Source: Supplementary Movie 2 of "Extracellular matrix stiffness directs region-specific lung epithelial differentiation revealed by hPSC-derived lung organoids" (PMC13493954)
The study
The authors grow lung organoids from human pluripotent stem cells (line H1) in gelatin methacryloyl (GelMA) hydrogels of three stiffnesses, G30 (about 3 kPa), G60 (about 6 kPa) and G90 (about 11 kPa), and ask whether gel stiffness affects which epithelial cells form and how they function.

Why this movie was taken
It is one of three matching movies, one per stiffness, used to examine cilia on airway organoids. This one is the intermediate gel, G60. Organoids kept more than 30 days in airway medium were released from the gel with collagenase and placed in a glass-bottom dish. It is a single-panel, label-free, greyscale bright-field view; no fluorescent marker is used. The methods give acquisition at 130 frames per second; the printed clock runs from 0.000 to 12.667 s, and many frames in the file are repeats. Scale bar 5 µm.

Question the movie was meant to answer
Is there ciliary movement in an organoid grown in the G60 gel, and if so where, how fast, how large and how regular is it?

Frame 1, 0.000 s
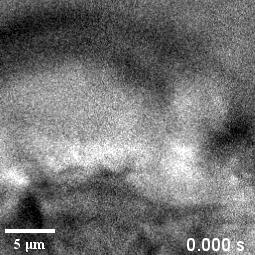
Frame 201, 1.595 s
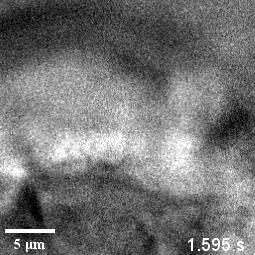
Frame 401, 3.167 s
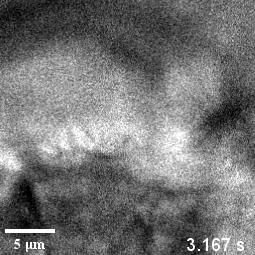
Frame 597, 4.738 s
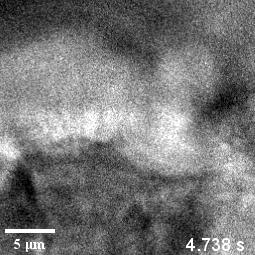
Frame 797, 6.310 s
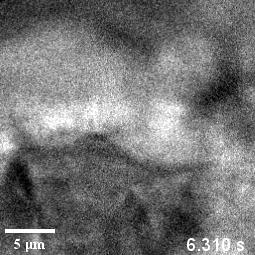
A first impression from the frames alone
The time base is ambiguous, so the 'slow' 5.4 Hz beat may partly be a clock or sampling effect. Seen: the printed clock reaches 12.667 s at file frame 1597 (about 126 file frames/s), but distinct views are 0.024 s apart (about 42/s), roughly one per three file frames. The background gives acquisition at 130 frames/s. Inference: if every third acquired frame was kept and then repeated, the clock is right within a few per cent and the beat is about 5.4 and 4.3 Hz. If the distinct views were consecutive 130 fps frames, all rates and the drift scale up about threefold, to roughly 17 and 13 Hz. With 42 views/s, motion above about 21 Hz would also alias. The conclusion that this beat is slower than the 11–12 Hz cited for human airway depends on which case holds.

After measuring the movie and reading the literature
The movie clock holds; the "repeats" are ours
The apparent clash between the printed clock and the stated camera speed is explained by our tools unpacking only every third frame: by its clock the file runs at about 126 frames per second, so the 5.4-per-second cilia rhythm is very probably not three times too slow, although the skipped frames could not be seen directly.

First, the limit: the test that would end the matter, looking at the skipped file frames or the camera record, could not be run. What follows is strong but indirect.

How fast cilia beat is only as trustworthy as the movie's clock. The first reader saw views 0.024 s apart, apparently one per three file frames, beside a stated 130 frames per second, and feared the 5.4 Hz beat might be about 17 Hz.

The mismatch is explained by our tools. One frame in three was decoded (534 of 1600), and the viewer substitutes the nearest kept frame: asking for 1-6 returned 1, 1, 4, 4, 4, 7. Kept frames are never repeats (0 of 533 pairs). The printed digits fit 126, 129 and 127 frames per second, counted per file frame, in 3 of 3 ciliary movies, within 1-3% of the Methods' 130. In 2 of 2 bead movies that were decoded in full, the clock and frame count match the Methods exactly, without repeats. That the ciliary files also hold one acquired frame per file frame is inferred.

The beat rates mostly agree with the clock. In 2x2 um squares over the cilia, the mean peak is 7.45 Hz in G60 (24 of 27 squares pass a shuffle test) and 8.14 Hz in G90 (83 of 84), against reported 6.97 and 8.34 Hz. A threefold error would make them 23 and 25 Hz, unlike anything plotted in Fig. 3a.

Some measurements disagree. G30 gives 6.97 Hz from only 26 of 56 squares, against 3.78 reported, and its ciliated cap shows no clear peak. G60 has no single 7 Hz rhythm: 5.41 and 9.02 Hz coexist in the tuft, with a weaker 4.3-4.4 Hz, and the average lies between. By median, G60 (9.02) exceeds G90 (7.61), the reverse of the paper. One movie per gel cannot test the paper's averages.

Aliasing is a limit of the decoded set, whose ceiling is about 21 Hz. Yet 132 of 133 passing squares peak below 11 Hz, and the exception, 15.2 Hz, is double a 7.6 Hz beat. No shared instrument line appears. PMC9178357 advises sampling 3-4 times the beat; here it is 7.8 and 4.7 times. The same paper warns that automated counting is less accurate at low frame rates, so exact values deserve the native file.

Commitment: the clock is right within about 3% (94%). The 5.4 Hz rhythm is not a threefold clock error, but '5.4 Hz' is an incomplete description of a tuft that also moves at 9 Hz. Whether different cells produce these rhythms, or neighbours shake the tuft, is untested.

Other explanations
A. Distinct views are consecutive 130 fps frames, all rates about 3.1x higher. For: only the decoded spacing. Against: needs the clock wrong by nearly the same factor in 3 of 3 movies although it is right in 2 of 2 bead movies; gives 5.41->16.7 and 9.02->27.9 Hz (G60), 7.61->23.4 Hz (G90), against reported means 6.97 and 8.34. 2%.
B. The file truly triplicates frames and the camera ran at 42-43 fps; clock right, stated 130 wrong. For: skipped frames unseen. Against: per-file-frame ticks sit near 130 in 3 of 3; no duplicates in 2 of 2 bead movies. The 5.4 Hz would be unchanged. 3%.
C. Peaks are aliases of motion above 21 Hz. For: decoded ceiling is about 21 Hz; 5.41 Hz could formally be 36.6 or 47.4 Hz, and folded harmonics look the same. Against: 132 of 133 passing ROIs in 3 movies peak below 11 Hz (the exception, 15.21 Hz, is twice 7.61); aliases should scatter up to 21 Hz. G90 also has weaker 15.4 and 17.2 Hz peaks, about twice 7.6 and 8.6. About 1%; native frames would settle it.
D. Clock off by 1-3% (130 instead of 126 fps). Possible; 5.41 becomes 5.58 Hz; immaterial.

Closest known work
PMC13493954 (source, passages opened): same movie; 130 fps and G60 CBF 6.97 Hz; no per-movie spectrum. PMC9178357 (nearest other paper, passages opened): down-sampled >600 fps mouse cilia movies to 30-300 fps. Same: frame-rate limits on CBF. It advises sampling 3-4x CBF, and room-temperature airway means hardly changed at 30-60 fps by manual counting; but it found FFT counting less accurate at low frame rates and recommends at least 150 fps, which counts against precise rates from our 42 views/s. Differs: mouse tissue, deliberate down-sampling. PMC3607980 (ciliaFA; search abstract only, not opened). Left as new: nothing biological, only a note on how this file was decoded.

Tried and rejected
Repeated or frozen frames: none in 5 of 5 movies as decoded. A shared instrument line near 51 Hz folding to 8.06 and 9.02 Hz as an independent clock: rejected, Movie 3 does not fit and jitter spectra share no line. Lamp flicker as a clock: no common line. Harmonics as an alias test: non-discriminating. Re-opening the main file to get skipped frames: refused. Fig. 3e kymographs as a time scale: no time axis. First drift script failed, rewritten. Drift-corrected and raw spectra compared: the main G60 peaks occur in both. Whole-field ROIs include swaying cell bodies, so they were replaced by ciliary windows with a shuffle test.

